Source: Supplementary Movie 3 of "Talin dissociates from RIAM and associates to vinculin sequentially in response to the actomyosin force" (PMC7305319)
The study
The authors use a cell-free microscopy assay with purified proteins to test how actomyosin force affects the binding of partner proteins to different regions of talin, an adhesion protein whose rod is made of helical bundles, some containing buried vinculin-binding sites.

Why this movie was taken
It tests one talin construct, containing bundles R7-R8 and a C-terminal actin-binding domain (R13), coated on glass as 5 µm disks spaced 30 µm apart. Three stacked panels: top, EGFP-vinculin head (Vh, 100 nM) without actomyosin; middle, Vh with actomyosin (AM); bottom, actin in that AM condition (2.4 µM actin, 2% Alexa594-labelled, plus 50 nM myosin II). Vh is a vinculin fragment lacking autoinhibition. All panels use the ImageJ fire colour table, so colour reports intensity (dark blue low, yellow-white high), not protein identity. One image every 30 s; printed clock 0 to 2400 s. Scale bar 10 µm.

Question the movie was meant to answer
Does the amount of Vh on R7-R8 disks change over time, and does it differ with and without actomyosin?

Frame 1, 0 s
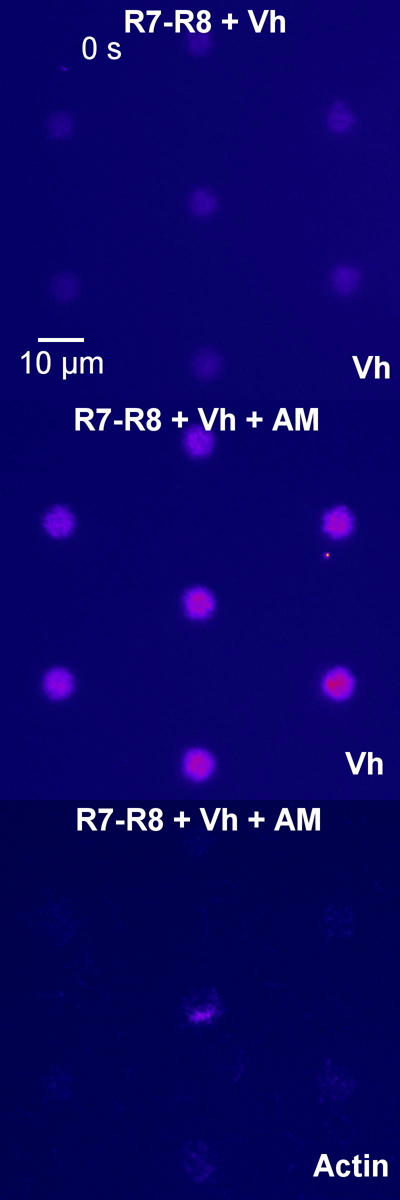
Talin normally links integrins to actin, and its rod bundles act as mechanical switches: pulling can unfold a bundle and expose helices that vinculin binds. Here each disk presents a talin fragment anchored to glass, with R13 available to capture actin filaments and R7-R8 carrying the buried vinculin-binding sites. Myosin II sliding those filaments could tension the fragment. Because R8 is inserted into R7, other work suggests it is partly shielded from stretch. EGFP-Vh, free of autoinhibition, reports accessible sites, so the test is whether actomyosin raises, lowers or leaves unchanged Vh binding.

At clock zero, Vh is already enriched on the talin disks in both conditions, weakly without actomyosin and clearly more with it. The weak signal fits some sites opening without force, as reported for R8, although nonspecific adsorption is not excluded. The actomyosin is only starting to engage: talin on the central disk holds a small, uneven patch of filaments, while most others carry faint speckles. Vh is not highest on that actin-rich disk, so local actin does not yet predict binding. The starting difference may reflect early force, but differing talin coating or time since mixing could also explain it; changes from here will be more telling.

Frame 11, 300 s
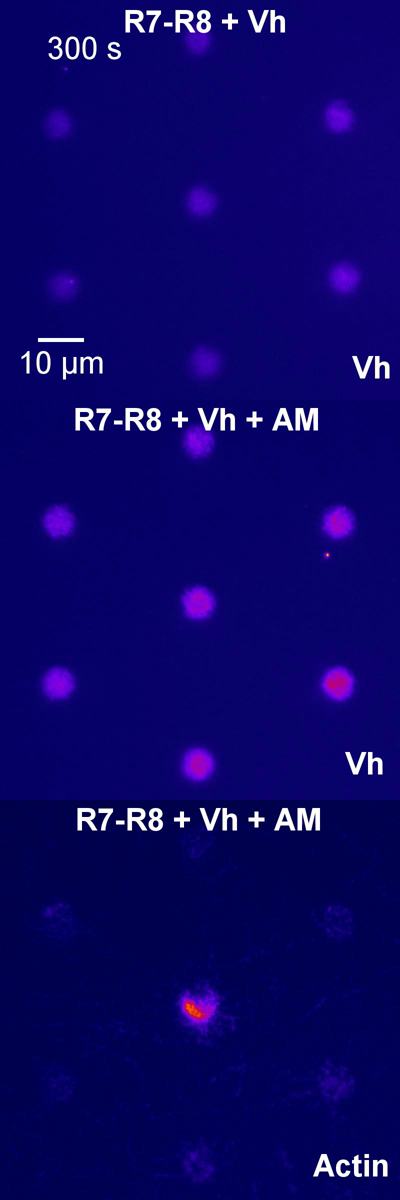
Actomyosin is building up on one talin disk without drawing in more Vh. On the central disk, actin brightens steadily and then sharply after about 240 s, condensing into a dense off-centre cluster with filaments splaying past the disk edge. R13 probably captures filaments while myosin II bundles and gathers them, so that each captured filament favours the next. The other disks gain only faint actin, so engagement is very uneven.

Vh on the central disk does not follow this rise, and on the actomyosin disks as a group it stays flat, as if binding there had already settled. Without actomyosin, Vh instead roughly doubles on the disks, though it remains well below the actomyosin level. That is expected if Vh slowly occupies sites that open spontaneously; other work finds that the R8 site binds vinculin without load (PMC8009661). The two conditions may thus have been caught at different stages of loading, which makes early force a weaker explanation for the initial difference, although actin density does not measure tension on talin.

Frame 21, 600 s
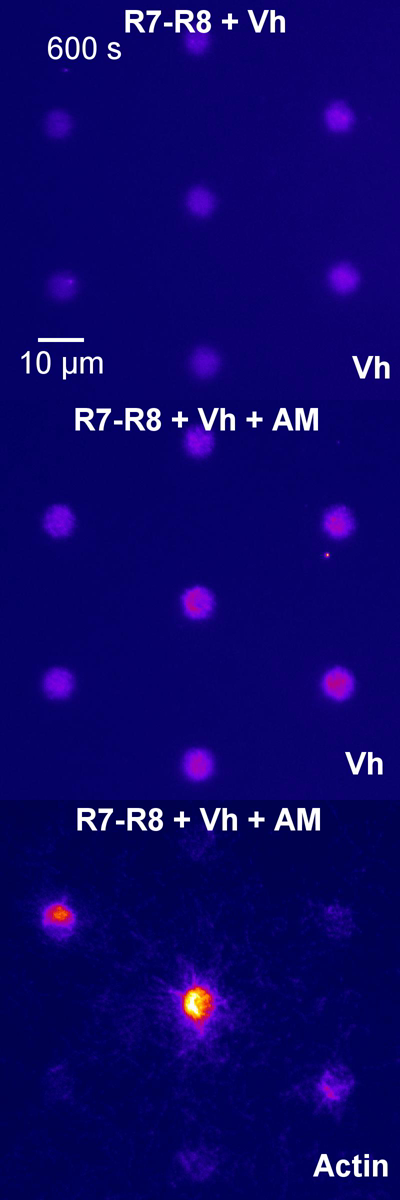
Actomyosin assembly is spreading to new talin disks, and it starts locally on each. The upper-left disk, almost bare at 300 s, captures a thin arc of actin at one edge by 330–360 s. That arc thickens and advances inward to a dense cap by 600 s, as if bound filaments help recruit and crosslink more. The lower-right disk gains a weaker patch from about 450 s. On the central disk, the dense cluster has spread over most of the talin, and filaments now radiate outward as an aster-like array. Myosin II probably gathers them, though it is unlabelled and no inward sliding can be resolved.

The upper-left disk is a useful internal test: its actin rises about fivefold while its total Vh does not change. The central disk only begins to gain Vh after about 510 s, a few percent by 600 s, and the gain lies where its actin is densest. The disks with little or only patchy actin lose several percent, perhaps through bleaching or release. Without actomyosin, Vh still climbs, but more slowly. Early actin capture alone therefore does not raise Vh; either little tension reaches R7-R8 yet, or tension there exposes few additional sites.

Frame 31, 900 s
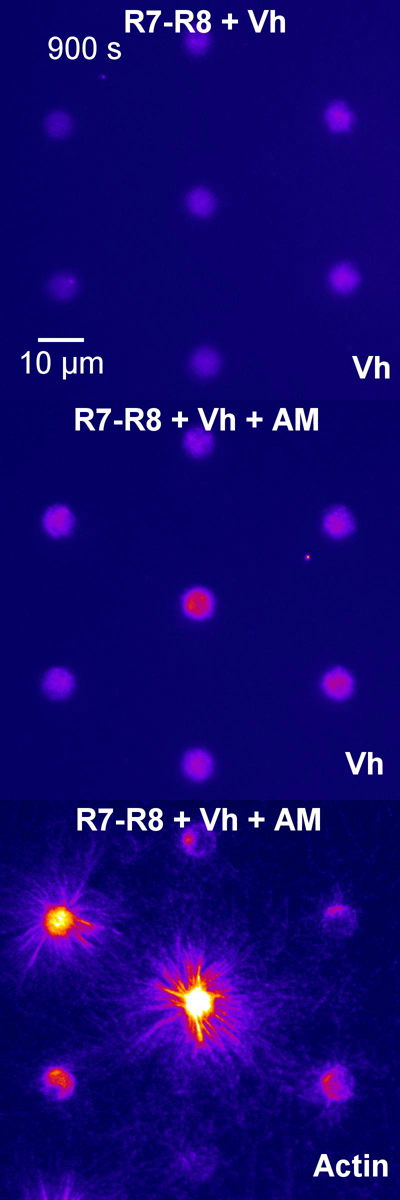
The actomyosin is maturing from patches on talin into radial bundle arrays. On the central disk, filaments coalesce into thick spokes, mostly after about 750 s, while its core saturates the display. The upper-left disk fills with actin and then sprouts long bundles, becoming a second aster. The lower-left disk repeats the edge-first start, from a small spot at 660 s to a thick crescent by 900 s, and caps also grow on the right-hand disks. R13 probably anchors filaments while myosin II bundles them.

Vh now responds on the disks that form asters: it rises by a little over half on the central disk and by about 40% on the upper-left one, some minutes after each first captured actin and as its bundles appear. On the lower-left disk Vh brightens only under the actin crescent. The saturated spokes have almost no counterpart in the Vh channel, which argues against actin bleed-through. Disks with little actin lose a few percent, and Vh without actomyosin creeps up slowly. Tension in a mature array may therefore expose some extra R7-R8 sites, or dense actin may retain Vh by another route; the gain is real but modest beside the growth of actin.

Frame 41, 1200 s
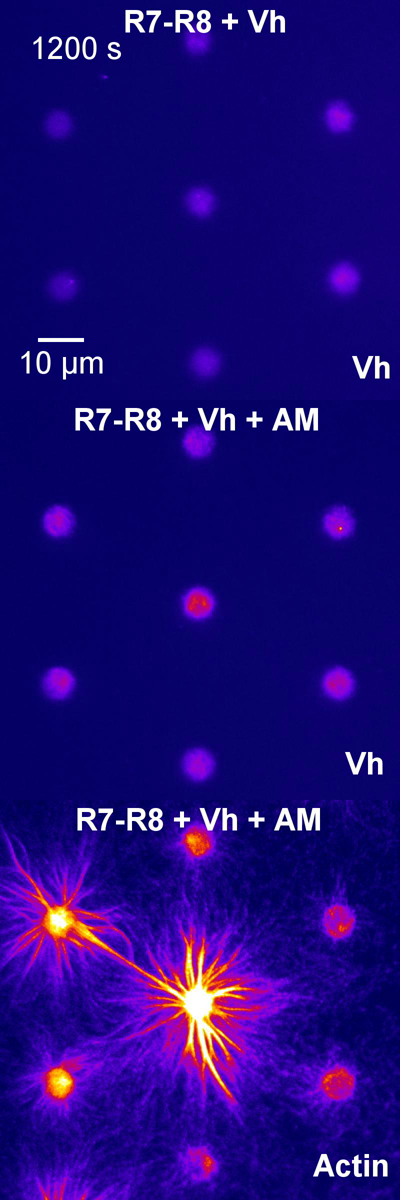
Actomyosin now links two talin disks mechanically. Bundles from the central and upper-left asters reach toward each other, meet as a faint strand by about 1050 s, and form a continuous bridge by 1080 s. The bridge then thickens as neighbouring strands on the upper-left side merge into it. Its straightness beside curved, free-ended bundles suggests it is under tension, probably from myosin II sliding filaments between two R13 anchorages, though force is not measured. Central spokes also lengthen and thicken, while the lower-left crescent spreads to cover its disk and starts to fray outward. The other disks fill too, so actin capture is now widespread.

Vh follows the newly covered disk rather than the bridge. On the lower-left disk it rises by about 30%, most where actin is densest. On the two bridged disks it only holds its earlier gain, peaking centrally near 1020 s. On the bottom and lower-right disks, which carry patchy actin without asters, Vh still declines slightly; without actomyosin it is nearly steady. A dense actin core thus accompanies a modest Vh gain, while an added visible link brings no further one. Either the accessible sites are soon filled or the bridge adds little load to R7-R8.

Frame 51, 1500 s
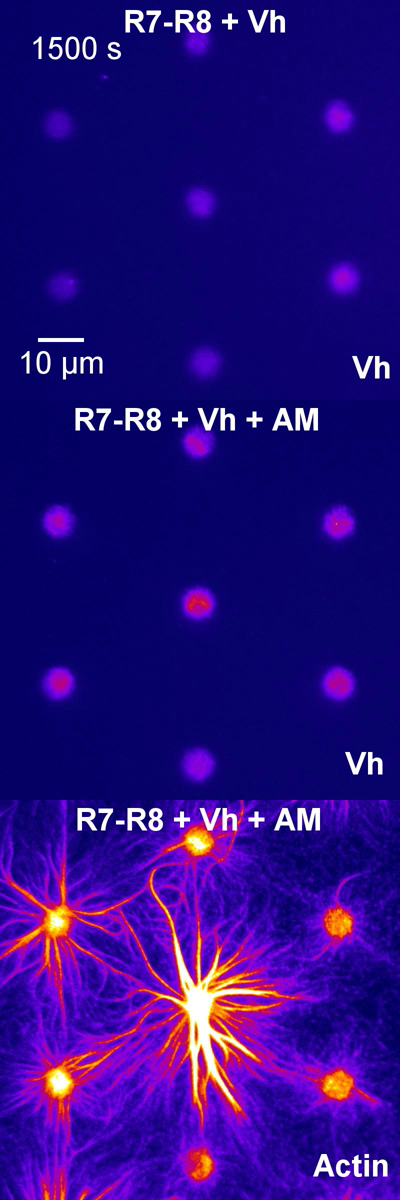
Contraction and breakage now remodel the actomyosin network. The bridge between the central and upper-left asters thickens until about 1380 s, splits into parallel strands by 1410 s, thins by 1440 s, and is replaced by slender, mostly bent strands by 1470 s. Myosin II probably pulled until filaments slid apart, crosslinks failed or R13 attachments let go; the later slack supports the earlier inference of tension. A second link, from the upper-left to the top disk, is present at 1260 s but gone at 1290 s. Meanwhile, central spokes lengthen and coalesce into a thick curved bundle toward the top disk, and the lower-left disk matures into an aster.

Vh on the upper-left disk neither jumps while the bridge is thick nor falls after it fails, though bound Vh could hold opened sites open after unloading. Vh does rise by about 20% on the maturing lower-left disk and starts up by about 10% on both right-hand disks as their actin fills in, while the central disk has passed its peak and the bottom disk keeps losing Vh. Without actomyosin, Vh climbs only slightly. R7-R8 thus shows a repeatable but small gain that accompanies actin maturing on a disk, not the fate of a single bridge.

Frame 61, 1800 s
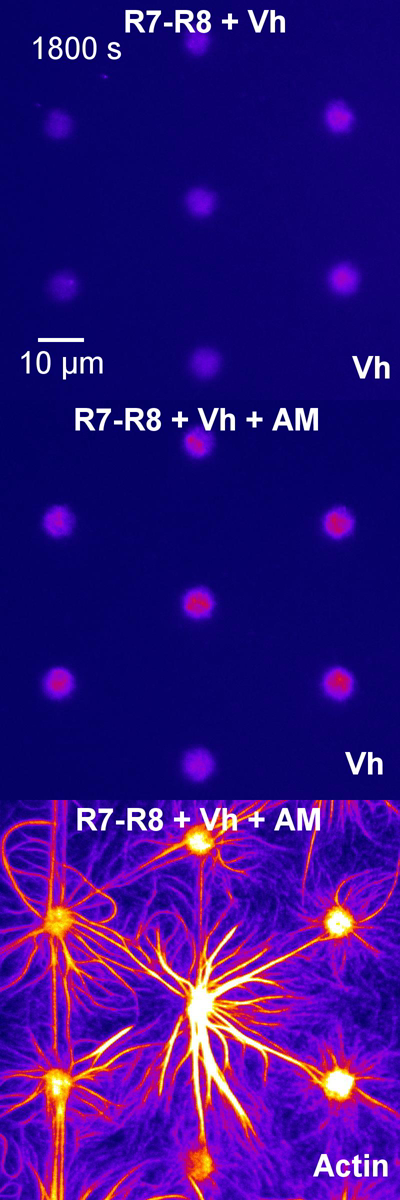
Actomyosin is redistributing among the talin disks through links that form, pull and fail. The thick curved bundle from the central aster straightens to near the top disk by 1560 s, then is shorter and bent at 1590 s, as expected if myosin II tensioned it until an attachment or crosslinks gave way. By 1560 s a spoke bridges to the upper-right disk and persists to 1800 s. Both right-hand disks accumulate dense actin, and a link also joins the central and lower-right disks. On the left, bundles connect the upper and lower asters, straight strands again link the upper-left and central asters by about 1680 s, and the central–lower-left strands snap by 1710 s, leaving crumpled filaments. Both left-hand cores lose actin, probably drawn off into bundles or released.

Vh moves with these actin changes: it rises by nearly 20% on both right-hand disks as their cores fill, and slips on the upper-left disk. The central disk also loses about an eighth although its actin still saturates the display, so the relation is not simple. Without actomyosin, Vh is steady. Some R7-R8 sites may thus be tension-sensitive, but the response stays small beside the large actin changes.

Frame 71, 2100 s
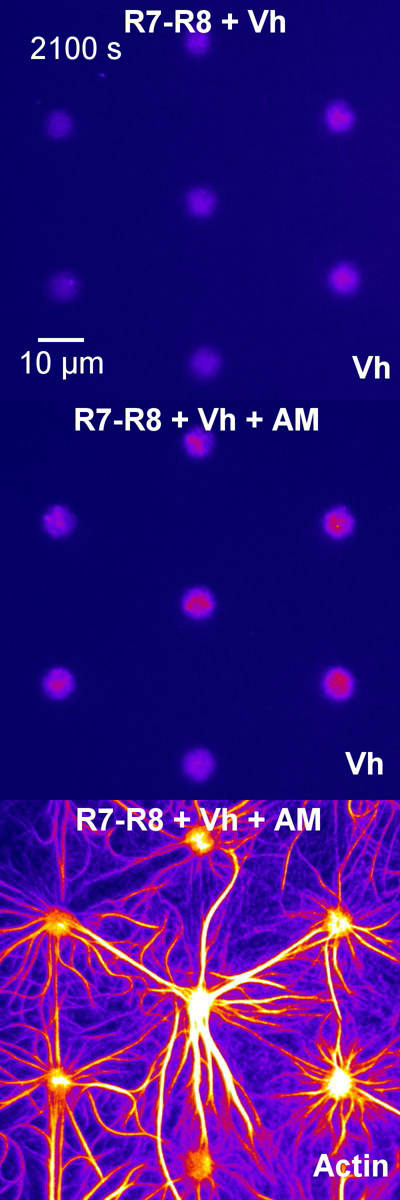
The talin-anchored actomyosin network is consolidating into fewer, thicker links. The rebuilt connection between the central and upper-left asters gathers its strands and fuses into one thick cable by 2100 s, so both anchorages still hold actin after the earlier failure. The central–upper-right link thickens similarly, and the central spokes merge into fewer trunks around a smaller core, probably as myosin II zips neighbouring bundles together. Turnover continues alongside: a long looping bundle between the upper-left and top disks is lost between 1950 and 1980 s, a thick curved bundle hanging from the top disk joins the central aster by 2040 s, and the straight central–lower-right link gives way between 2070 and 2100 s. The lower-right disk sprouts radial bundles.

Vh on the upper-left disk slips by a further tenth despite its rebuilt, thickening bridge, lower-left Vh falls by about an eighth and central Vh also dims, while the right-hand disks, which gained Vh most recently, largely hold it. Without actomyosin, Vh is steady. Each Vh gain thus seems to fade with time rather than follow which links are taut; bleaching, Vh release or loss of load could all do this, and the load reaching talin is unmeasured.

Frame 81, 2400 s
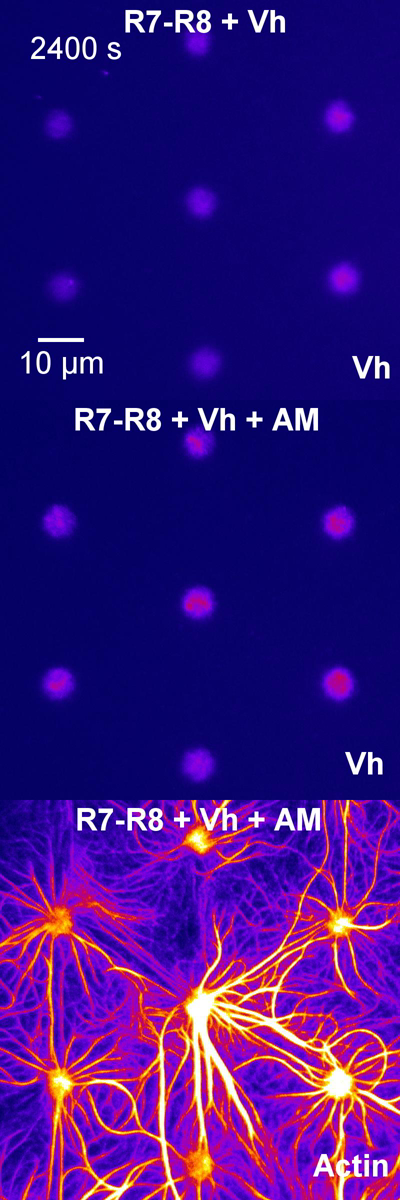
The actomyosin network now loses several of its main links while the talin disks keep their actin cores. The thick bundle toward the top disk folds into a loop at 2130 s and is a short stump by 2160 s. The central–upper-left cable splits into strands, disappears between 2250 and 2310 s, is replaced by a thinner straight link at 2340 s, and is broken again at 2400 s. An upper-left–top link straightens by 2310 s and is also lost, leaving splayed filaments. The central–upper-right cable frays from about 2340 s and is reduced to thinner strands, while thick bundles reach the lower-right disk. Myosin II probably loads each link until crosslinks or R13 attachments yield, then remaining filaments reconnect.

Vh shows no step at these failures, but it drifts down by about a tenth on five actomyosin disks, including the right-hand ones that had held their gains; without actomyosin it is steady. The earlier gains are thus largely lost, and average Vh with actomyosin ends close to its starting level. Because those disks were brighter from the start, that offset cannot be credited to network growth. Overall, actomyosin gives R7-R8 only a small, passing gain in Vh, consistent mostly with sites accessible at low force, unless little load reaches these bundles.

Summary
Talin fragments anchored on glass capture actin, probably through R13, while myosin II can bundle and pull the filaments; Vh reports vinculin-binding sites accessible in R7-R8. At 0 s Vh already marks every disk, nearly five times more strongly with actomyosin, although only the central disk holds an obvious actin patch. Actin condenses there by 300 s, then on the upper-left disk by 600 s, and elsewhere by 1200 s. Patches mature into radial arrays, and a straight bridge joins two disks by 1080 s. Bridges then thicken, split, disappear and re-form, notably around 1380–1680 s and 2100–2400 s, as expected of a contractile network whose crosslinks or attachments yield, although tension is not measured. Vh stays on the talin disks and off the bundles. Without actomyosin it doubles by 300 s, reaches almost three times its start by about 1500 s, then holds steady. With actomyosin it rises by roughly 40–80% on each disk that fills with dense actin and sprouts bundles, later fades, and returns on average close to its starting level.

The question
Largely answered for this field. Vh on R7-R8 changes over time in both conditions, but differently: a slow, lasting rise without actomyosin, and a modest, transient rise on individual disks with it (central, 510–1020 s; upper-left, 600–1290 s; lower-left, 750–1680 s; right-hand disks, from about 1100–1400 s to 1830–1950 s). Vh is higher with actomyosin throughout, but the gap is largest at 0 s, before most disks gain actin, roughly halves by 2400 s, and never regains its starting size. The growing network therefore drives no lasting net binding. In the study's companion movies, actomyosin raises Vh about tenfold on R11 and thirtyfold on R1-R2-R3, so R7-R8 responds weakly at most, consistent with an R8 site open without load (PMC8009661) and R8 lying outside the direct force path (PMC4941051). In those movies the two conditions start at similar levels, so the initial offset here more likely reflects coating or mixing time, though this movie cannot settle it. Nor does it show how much force reaches R7-R8.

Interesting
First, actin capture is staggered and often starts at a disk edge (upper-left, 330–600 s; lower-left, 660–900 s). This could mean cooperative recruitment around a first captured bundle. Timing and place are clear, mechanism uncertain; vary R13 density or omit myosin while tracking single filaments.

Second, links between disks repeatedly fail and re-form. The weakest element could be crosslinks, myosin or R13, making the network limit its own load on talin. The turnover is clear, its cause uncertain; blebbistatin (using a light-stable form), labelled myosin and laser cutting of bridges would help.

Third, the transient Vh gain appears on five disks in turn, each after dense actin arrives, and on the lower-left disk under the actin crescent first. The bottom disk gains moderate actin but hardly any bundles of its own, and loses Vh throughout. This could mean that only a mature, pulling array exposes R7-R8 sites, or that dense actin retains Vh indirectly; bleed-through is unlikely because saturated bundles are almost invisible in the Vh channel. The later fading may be bleaching, release or unloading. Timing is clear, cause uncertain; test with actin lacking myosin, R8 mutants that resist opening or actin binding, and Vh photobleaching recovery.

